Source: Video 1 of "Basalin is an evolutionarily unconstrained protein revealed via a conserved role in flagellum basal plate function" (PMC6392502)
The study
The authors examine basalin (Tb927.7.3130), a protein of the flagellum transition zone in the parasite Trypanosoma brucei. Earlier work placed it at the extreme distal end of this zone, which lies between the basal body and the axoneme. They deplete it by inducible RNAi and examine the cells and their flagella.

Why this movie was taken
It is part of the first description of cells depleted of basalin, from an RNAi screen of flagellum proteins. Live T. brucei cells (SMOX 927 line) in culture are filmed by phase contrast on an inverted microscope; there is no fluorescent marker. RNAi is induced with doxycycline (2 µg/mL). Four panels show separate fields: 0 hours (top left, uninduced), 24 hours (top right), 48 hours (bottom left) and 72 hours (bottom right) of RNAi. These labels are induction times, not a running clock. The methods give 100 ms exposures at maximum frame rate; exact frame interval, playback speed and scale are not given.

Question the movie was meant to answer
Does depleting basalin change how the cells move, or how they look and are distributed, and if so, by which time of induction?

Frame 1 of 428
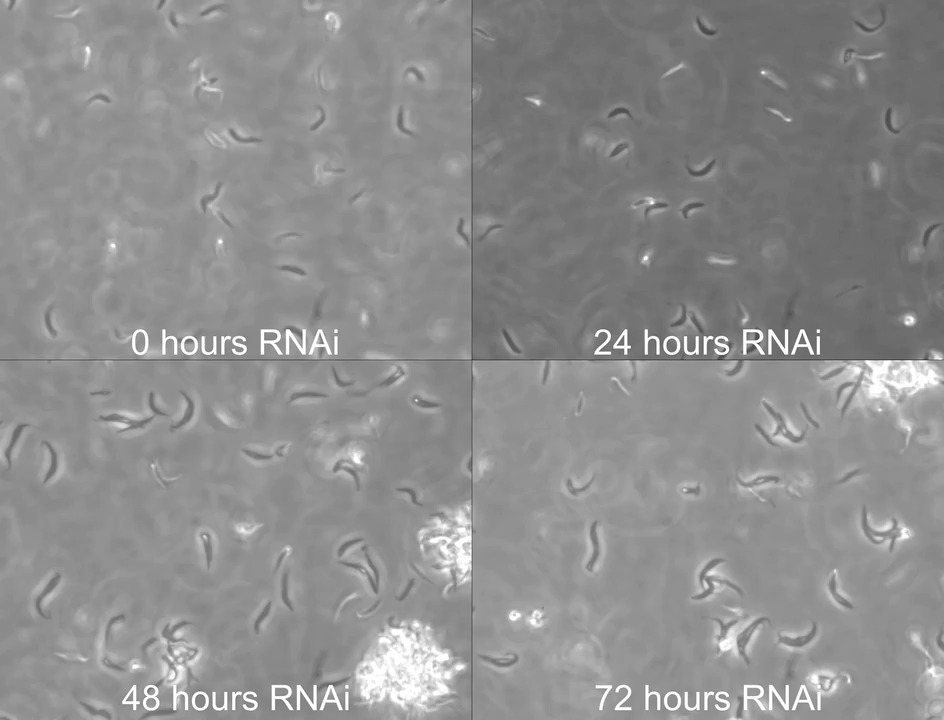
Trypanosoma brucei is a slender, single-celled parasite that swims with one flagellum, attached along most of its body. The axoneme, a 9+2 microtubule array driven by dynein, normally beats from tip to base, pulling the cell forward flagellum-tip first. The flagellum also guides cell shape and division. Below the axoneme, the transition zone joins it to the basal body, and in other work the central pair begins at its distal end, where basalin sits. Depleting basalin therefore tests whether this junction is needed to build a working flagellum; old flagella may persist, so the effect could emerge over successive divisions.

At 0 and 24 hours of induction, the cells are mostly single, curved and scattered, many out of focus and so probably suspended at different depths. By 48 hours, cells have gathered into dense, phase-bright aggregates with cell bodies projecting from their edges, while neighbours lie singly or in small groups. The 72-hour field also holds a large aggregate and several small clusters. Clumping of this kind is known in trypanosomes with impaired motility or incomplete separation after division, and either could apply here. One still frame cannot show beating or swimming, and these are separate fields, so impaired motility remains a guess for now.

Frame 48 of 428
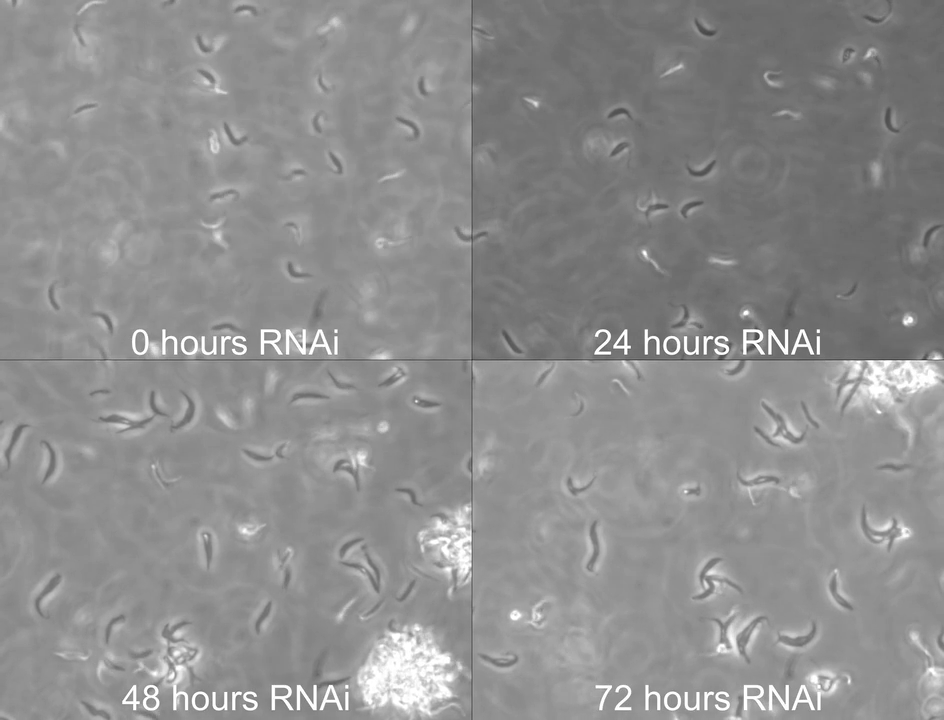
The uninduced cells are driving themselves with beating flagella, while most cells at 24, 48 and 72 hours of induction barely move. At 0 hours, cell bodies switch between straight, S-shaped and sharply bent forms, turn end-on to the view and leave or enter the focal plane; hardly any keeps both its place and its outline. At 24 hours, most cells keep the same position and curvature, and only some bend or reorient on the spot.

Loss of effective movement therefore has direct support, and it is already present at 24 hours, in a field without large clumps. That order suggests motility fails first and clumping follows. By 24 hours, a few divisions have probably left most cells with flagella built without enough basalin, perhaps with faulty central pairs, although phase contrast cannot show this.

The loss is not universal. At 72 hours, a single cell below the large aggregate bends into successive waves and advances about one body length, thin end leading, while its neighbours stay put. It may still carry an old flagellum, since in other *T. brucei* RNAi lines flagella built before induction stay normal (PMC2048497).

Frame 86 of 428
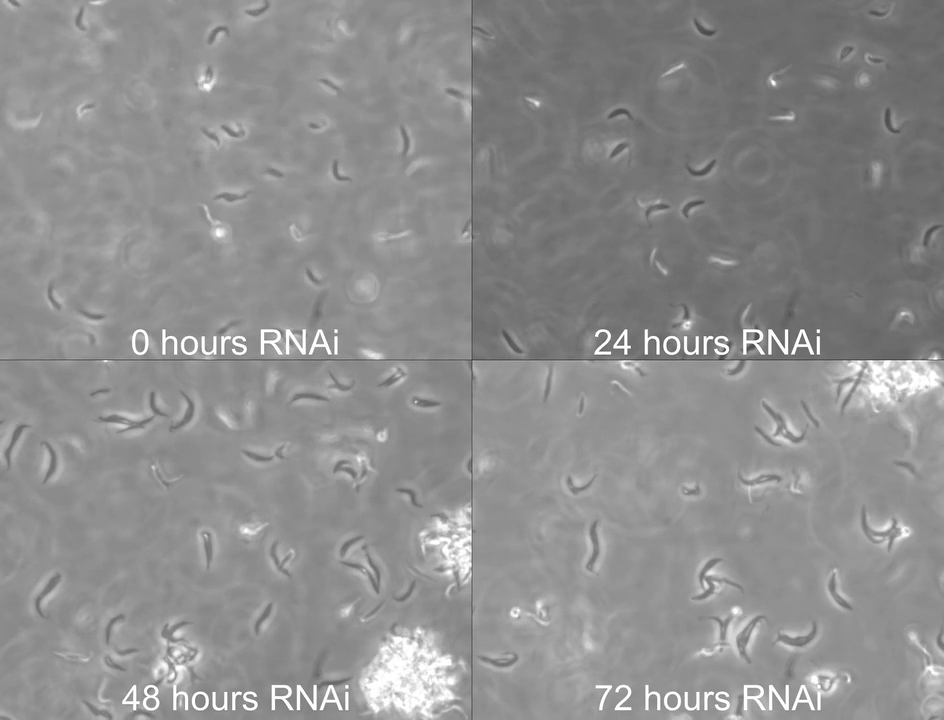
Uninduced cells keep their flagella working. Nearly every focused body at 0 hours bends, rotates or tips out of the focal plane, although many travel only a short way. The images are too sparse to follow individual waves or tell a tip-to-base beat from a base-to-tip one.

Most induced cells hold the same place and curvature, but they are not all paralysed. At 24 hours a few cells turn end-on or change curvature in place. At 48 hours a dark cell folds and reopens across a thin, stationary neighbour. At 72 hours the cell below the large aggregate goes on flexing and creeps further from where it began, while nearby crescents do not shift. Some flagella therefore still generate force, and a few still propel. In procyclic trypanosomes lacking central-pair or radial-spoke proteins, flagella keep only a rudimentary beat (PMC1579245), so weak bending fits that idea without proving it.

The large aggregates keep their overall form; the biggest 48-hour one slips very slightly as a single body. No cell clearly leaves or joins them, so this interval does not show how they form.

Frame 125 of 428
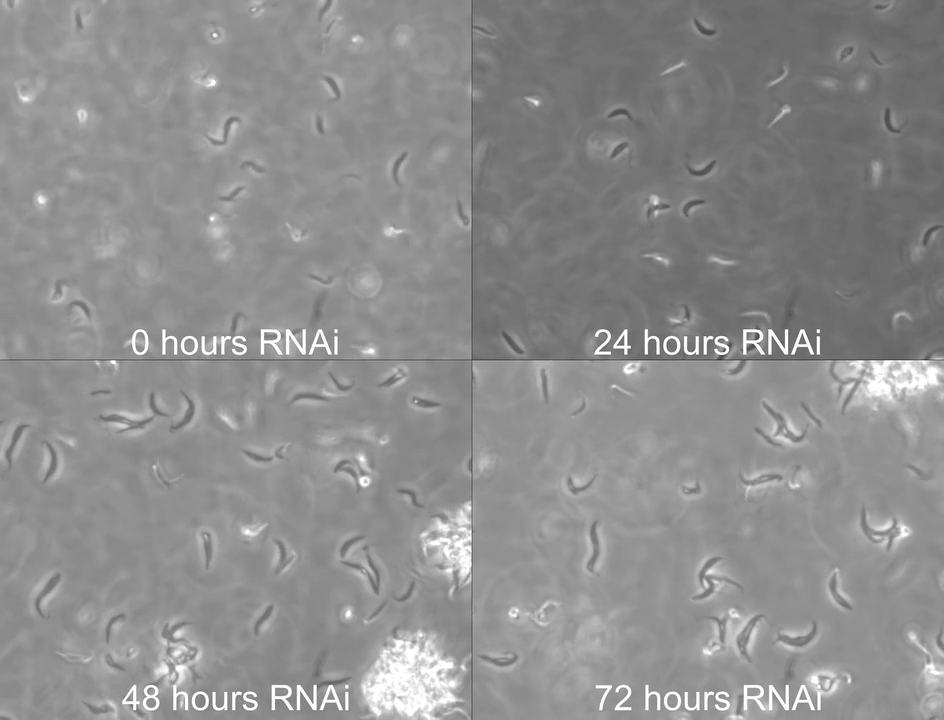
Uninduced flagella keep reshaping the cells they are attached to: one body flips between a bent and a nearly straight form, and another folds from a shallow curve into a tight S. *T. brucei* has a cage of subpellicular microtubules under its membrane, which is flexible but holds a resting shape. The repeated bending at 0 hours therefore probably reflects flagellar force working against that cage.

In the induced fields, many crescent-shaped cells keep almost exactly the same curve and position throughout, probably close to that resting shape. Others bend strongly. At 72 hours the travelling cell passes through a U, an arch and a V, shapes that tilting alone would not give, so its flagellum is surely driving the body; it gains only a little ground. At 48 hours the dark cell lying against its thin neighbour kinks and shifts along it, and a cell end becomes visible end-on beside a small group. At 24 hours a few cells reorient or turn an end toward the viewer.

The aggregates keep their internal arrangement, although the biggest 48-hour one is slowly sliding as a unit, so the interval adds little about how they form.

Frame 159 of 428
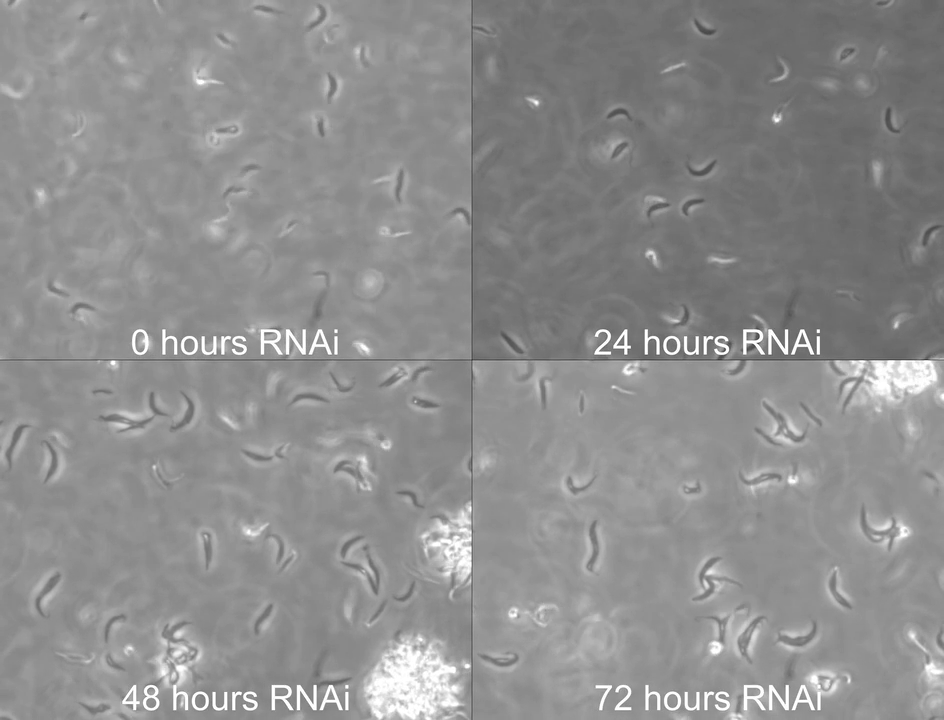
Without basalin, most flagella that still act tip or pivot a cell rather than propel it. At 24 hours, one elongated cell turns end-on and another tips up and then lies at a new angle, both close to where they started. At 48 hours, the end-on cell beside a small group tips away. At 72 hours, one cell turns end-on beside its neighbour.

A few cells do make headway. At 72 hours the bending cell reaches the edge of the field. At 48 hours the dark cell slides past its thin neighbour toward a small bright cluster, and another cell, bending as it comes, enters the field and meets stationary cells near its border. Because close neighbours stay still, bulk flow is an unlikely cause, and thermal tumbling should be slow for cells this long, so flagellar beating is the better guess.

At 0 hours, cells keep folding, straightening and moving through the focal plane. Many induced cells lie flat and in focus, probably because cells that cannot swim settle. Settling would bring them into contact and could promote clumping, although the large aggregates show no clear gain or loss of cells here.

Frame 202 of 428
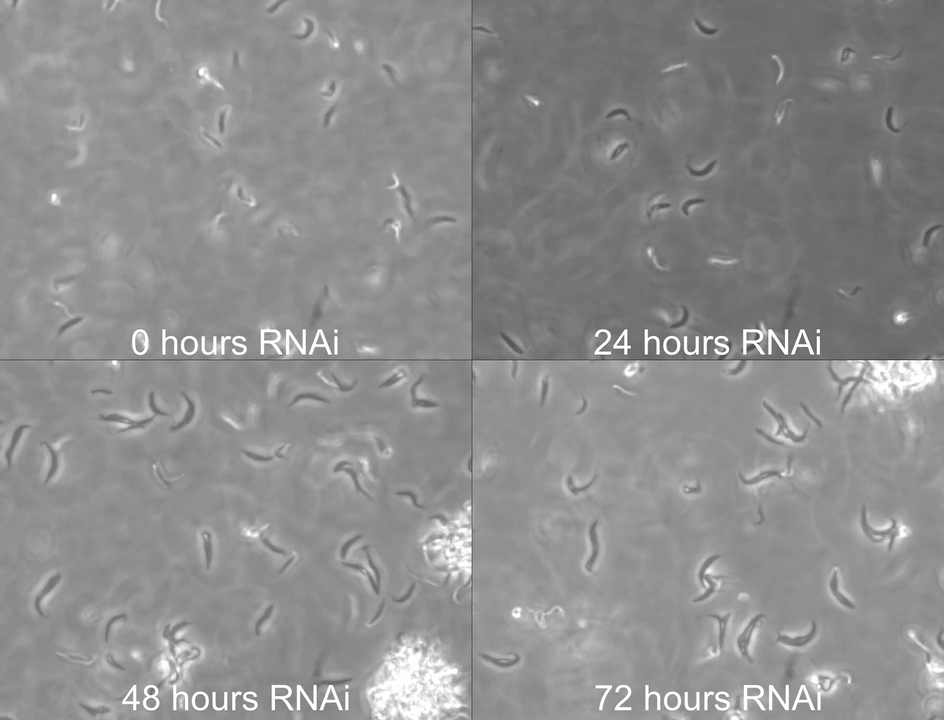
The uninduced cells turn over repeatedly, while most active induced cells make smaller changes around a fixed spot. At 0 hours, one cell goes end-on, swings back side-on, then tips up and lies flat again within this interval. Repeated reversals like these need continuing flagellar force.

The travelling 72-hour cell now leaves the field, about two body lengths from where it began, so at least one cell still swims after 72 hours of RNAi. At 48 hours, the dark cell that slid past its thin neighbour touches the small bright cluster with its far end. Motile cells can thus still carry themselves into contact with non-motile ones.

At 24 hours, a cell that stood end-on tilts down and stays flat beside its original position, and two others straighten or change angle. At 72 hours, a thin, looped body opens into a wavy line while its bright end stays put. Pure drift or pivoting explains that poorly, so it supports a flagellum bending with one end held, although a rolling coiled body could look similar.

Most other induced cells keep their curve and place, and the large aggregates neither break up nor clearly recruit cells.

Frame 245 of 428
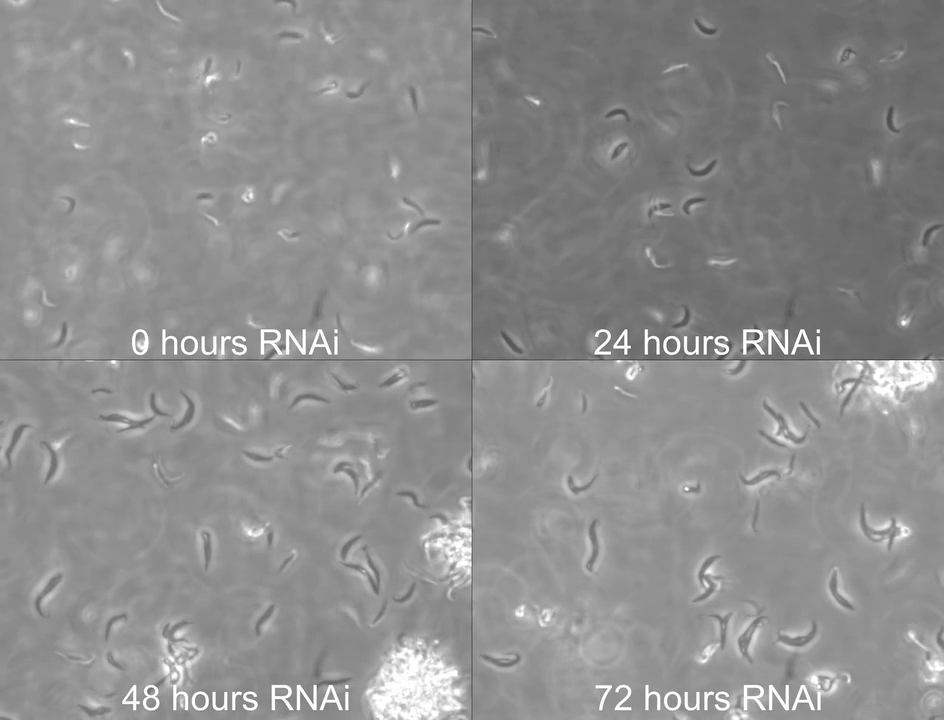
Some basalin-depleted flagella are still active at 72 hours. The thin body that had opened into a wavy line changes its loops, then draws back into two bright spots in the same place. A shape change that reverses needs an ongoing force, so this supports weak bending over one-off relaxation, although a coiled body rolling through focus remains possible. Nearby, a short hooked body becomes a straight line.

At 48 hours, the dark cell that had reached the small bright cluster bridges it to the thin neighbour, then lets go of the neighbour and draws in beside the cluster. The cluster and the neighbour hold still, so this cell is moving itself from one to the other; contact here is loose and does not trap it. Another 48-hour cell flexes against a stationary spindle-shaped cell and drops out of focus.

At 24 hours, a curved cell straightens near where it was. Uninduced cells reorient far more often: one crescent rotates through successive angles, while another alternates between end-on and side-on. The large 72-hour aggregate keeps its place and the 48-hour one only slides slightly as a whole; residual movement does not disperse either.

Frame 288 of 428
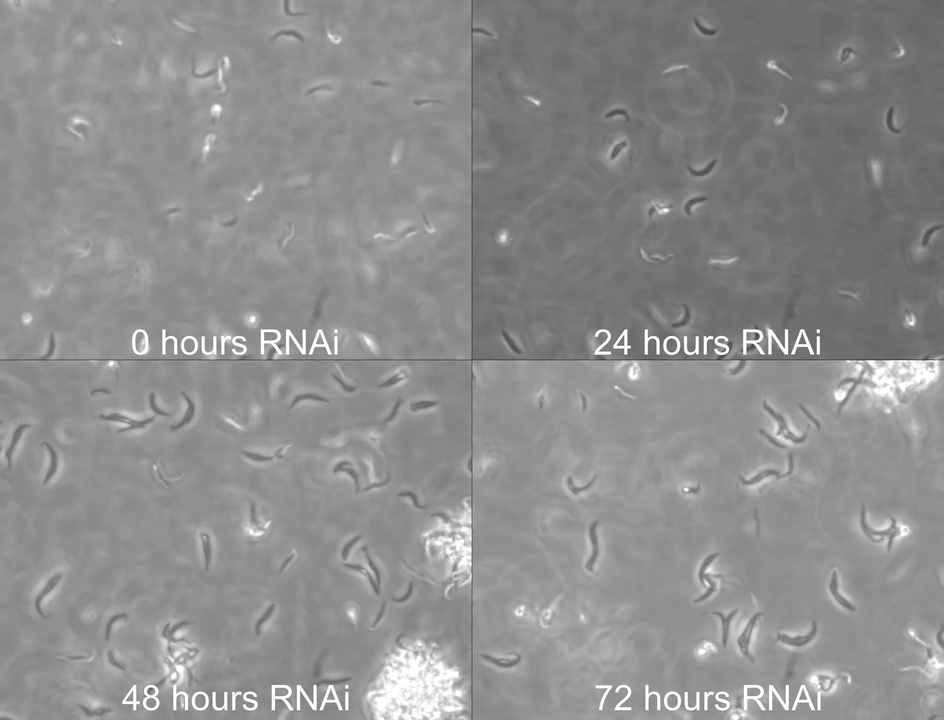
Uninduced flagella keep turning cells over. At 0 hours, one cell stays end-on for most of the interval, then tips into a wavy side-on shape, while another stretches out a tail and then changes outline again. Holding one place for a while is therefore not in itself evidence of a dead flagellum; what separates the fields is how many cells stay unchanged.

Motile stragglers remain after depletion. At 48 hours the dark cell works around the small bright cluster and emerges on its far side, and a second bending cell returns to focus and moves through a series of waves toward a small group. At 72 hours a slender, wavy body extends from a small cluster at the edge of the field, still attached at one end. Active bending explains these changes better than settling or rolling.

At 24 hours, one cell tips until a bright end replaces much of its length, a V-shaped cell opens into a shallow curve near its starting place, and a bright, nearly end-on cell comes into focus. At 48 hours, a cell beside a curved neighbour turns end-on. The large aggregates persist, with no clear cell joining or leaving them.

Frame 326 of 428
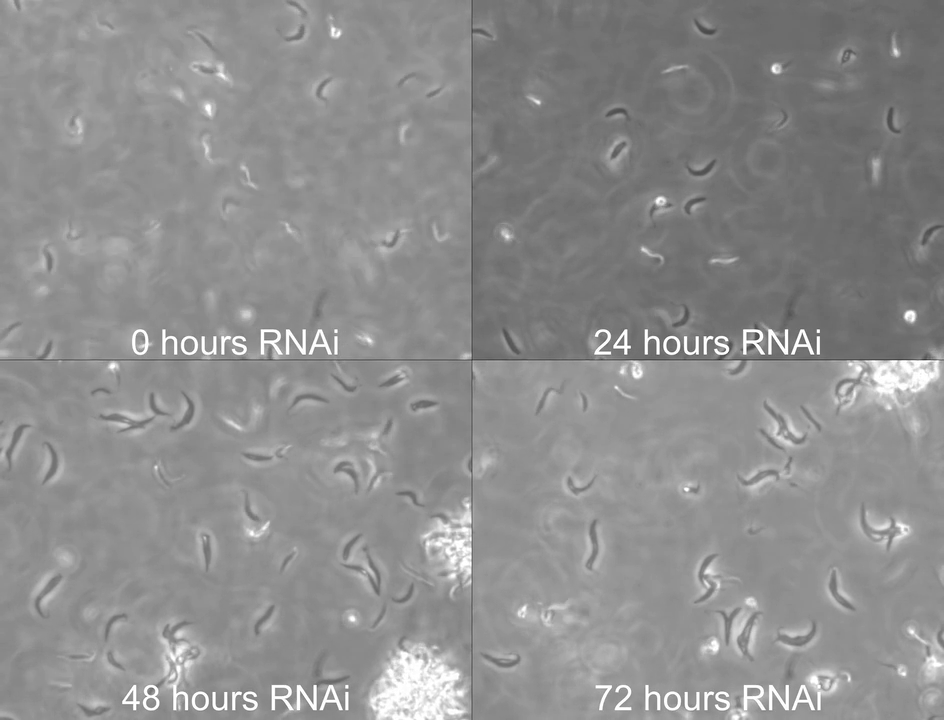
A depleted cell can still pull free of its neighbours. At 72 hours, the slender body extended from the small cluster at the field's edge bends into a V, detaches and comes to lie clear of it, while the rest of the cluster stays put. Some members of small groups are therefore held only loosely and retain enough force to leave.

Other depleted flagella keep bending without travel. The thin 72-hour body that earlier opened and drew back into two bright spots unfolds again in place, now at a different angle; a second cycle favours continuing dynein-driven bending, although repeated rolling could still mimic it. A body at the edge of the large 72-hour aggregate also folds into a loop, so clumped cells are not all inactive.

At 24 hours, one elongated cell tips end-on where it lies. At 48 hours, the dark cell flexes beyond the small cluster with one end still touching it, and the second bending cell closes on its group. Most neighbours keep the same curve and place. Uninduced cells do more: one stretches from a short curve into a thin line and then refolds, while another swings through successive angles as it shifts. The large aggregates keep their general outlines.

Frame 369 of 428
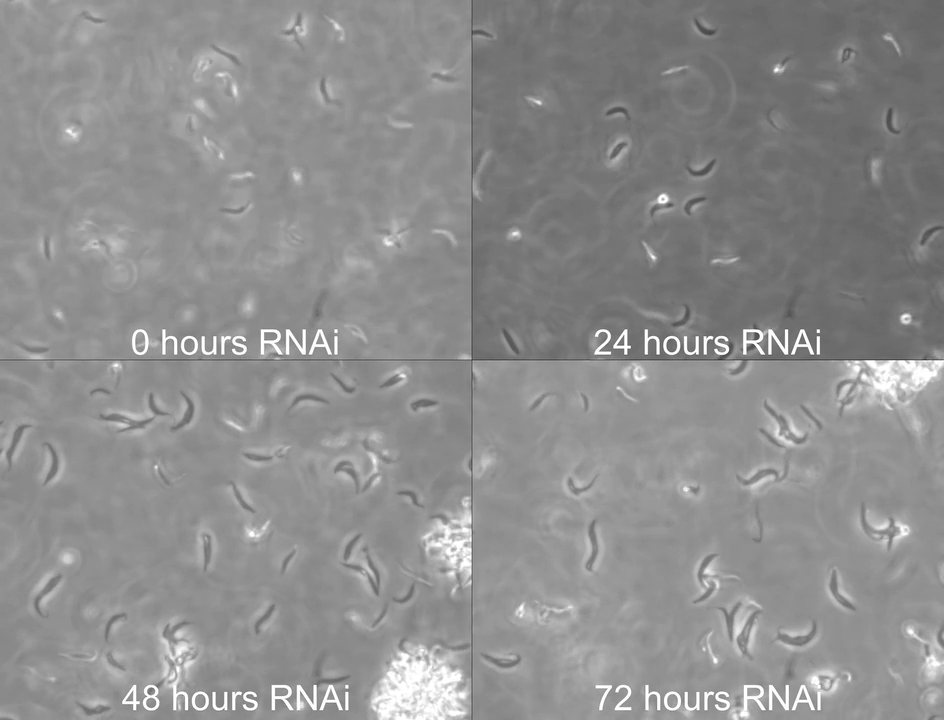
At 48 hours one cell leaves a small cluster under its own power. The dark cell that had been flexing with its end against the bright cluster arches, straightens and draws away, leaving a clear gap while the cluster hardly moves. Over the film it has gone from beside one neighbour, past a second and around the cluster, more than two body lengths. The second bending 48-hour cell does the opposite, reaching a small group and becoming hard to separate from it. Contact among depleted cells is therefore not always permanent.

At 72 hours, a thin body below a small group unfolds stepwise from a short curl into a long, hooked line, and an elongated cell elsewhere straightens, then bows into an arch near where it lay. Weak local bending would explain both, although a coil rolling into the focal plane could also lengthen in view.

At 24 hours, a wavy cell straightens in place and an end-on cell tilts down. Uninduced cells remain more active as a population: one unfolds from a hook, lies straight, then curves again, and a crescent changes its bend. The large aggregates keep their form, so residual movement still fails to break them up.

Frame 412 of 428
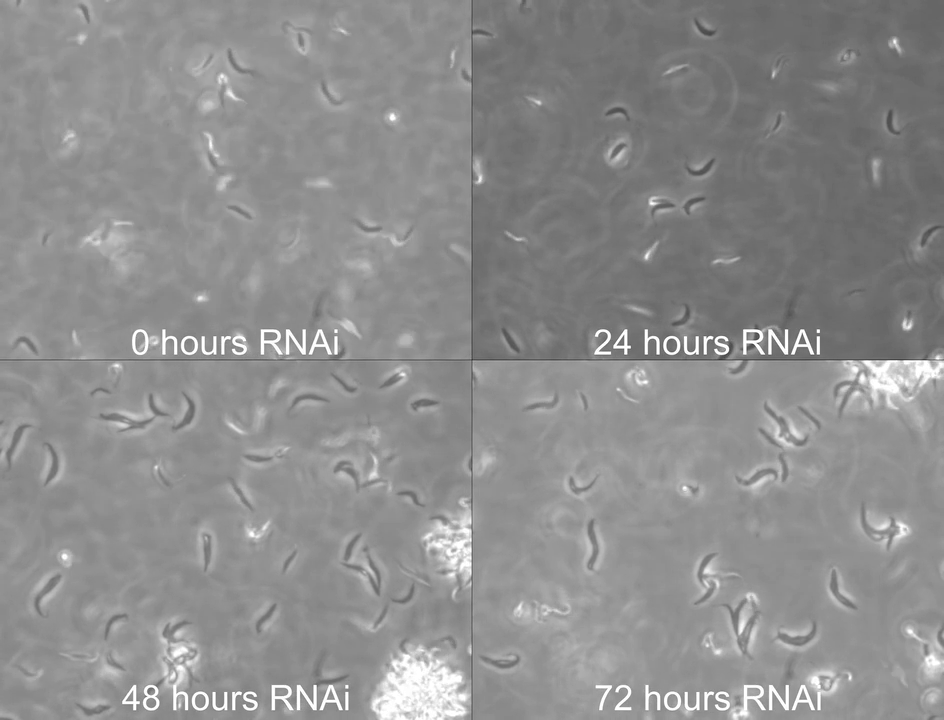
Some basalin-depleted flagella probably still bend their cells at 72 hours without moving them away. The elongated cell that had bowed into an arch flattens into a nearly straight line and then a slight wave in the same place; that reversal fits weak continuing beating better than one-off relaxation. The long, hooked body below a small group shortens stepwise and is almost lost from view, so it may have curled up again or tilted out of focus. Two neighbouring cells in another small group now meet at one end, forming a V.

At 24 hours, a cell standing end-on among neighbours tips flat, and another does so late in the interval. At 48 hours, an end-on cell sharpens into focus in place, the cell that left the small cluster keeps bending clear of it, and a thin cell in open space bends as it edges along. Uninduced cells reverse more often: one bends, folds, arches and straightens, while another goes end-on and back.

The large aggregates hold together. Across the movie, loss of effective movement in most cells is evident by 24 hours and large clumps by 48, an order that fits motility failing first, but separate fields cannot prove cause.

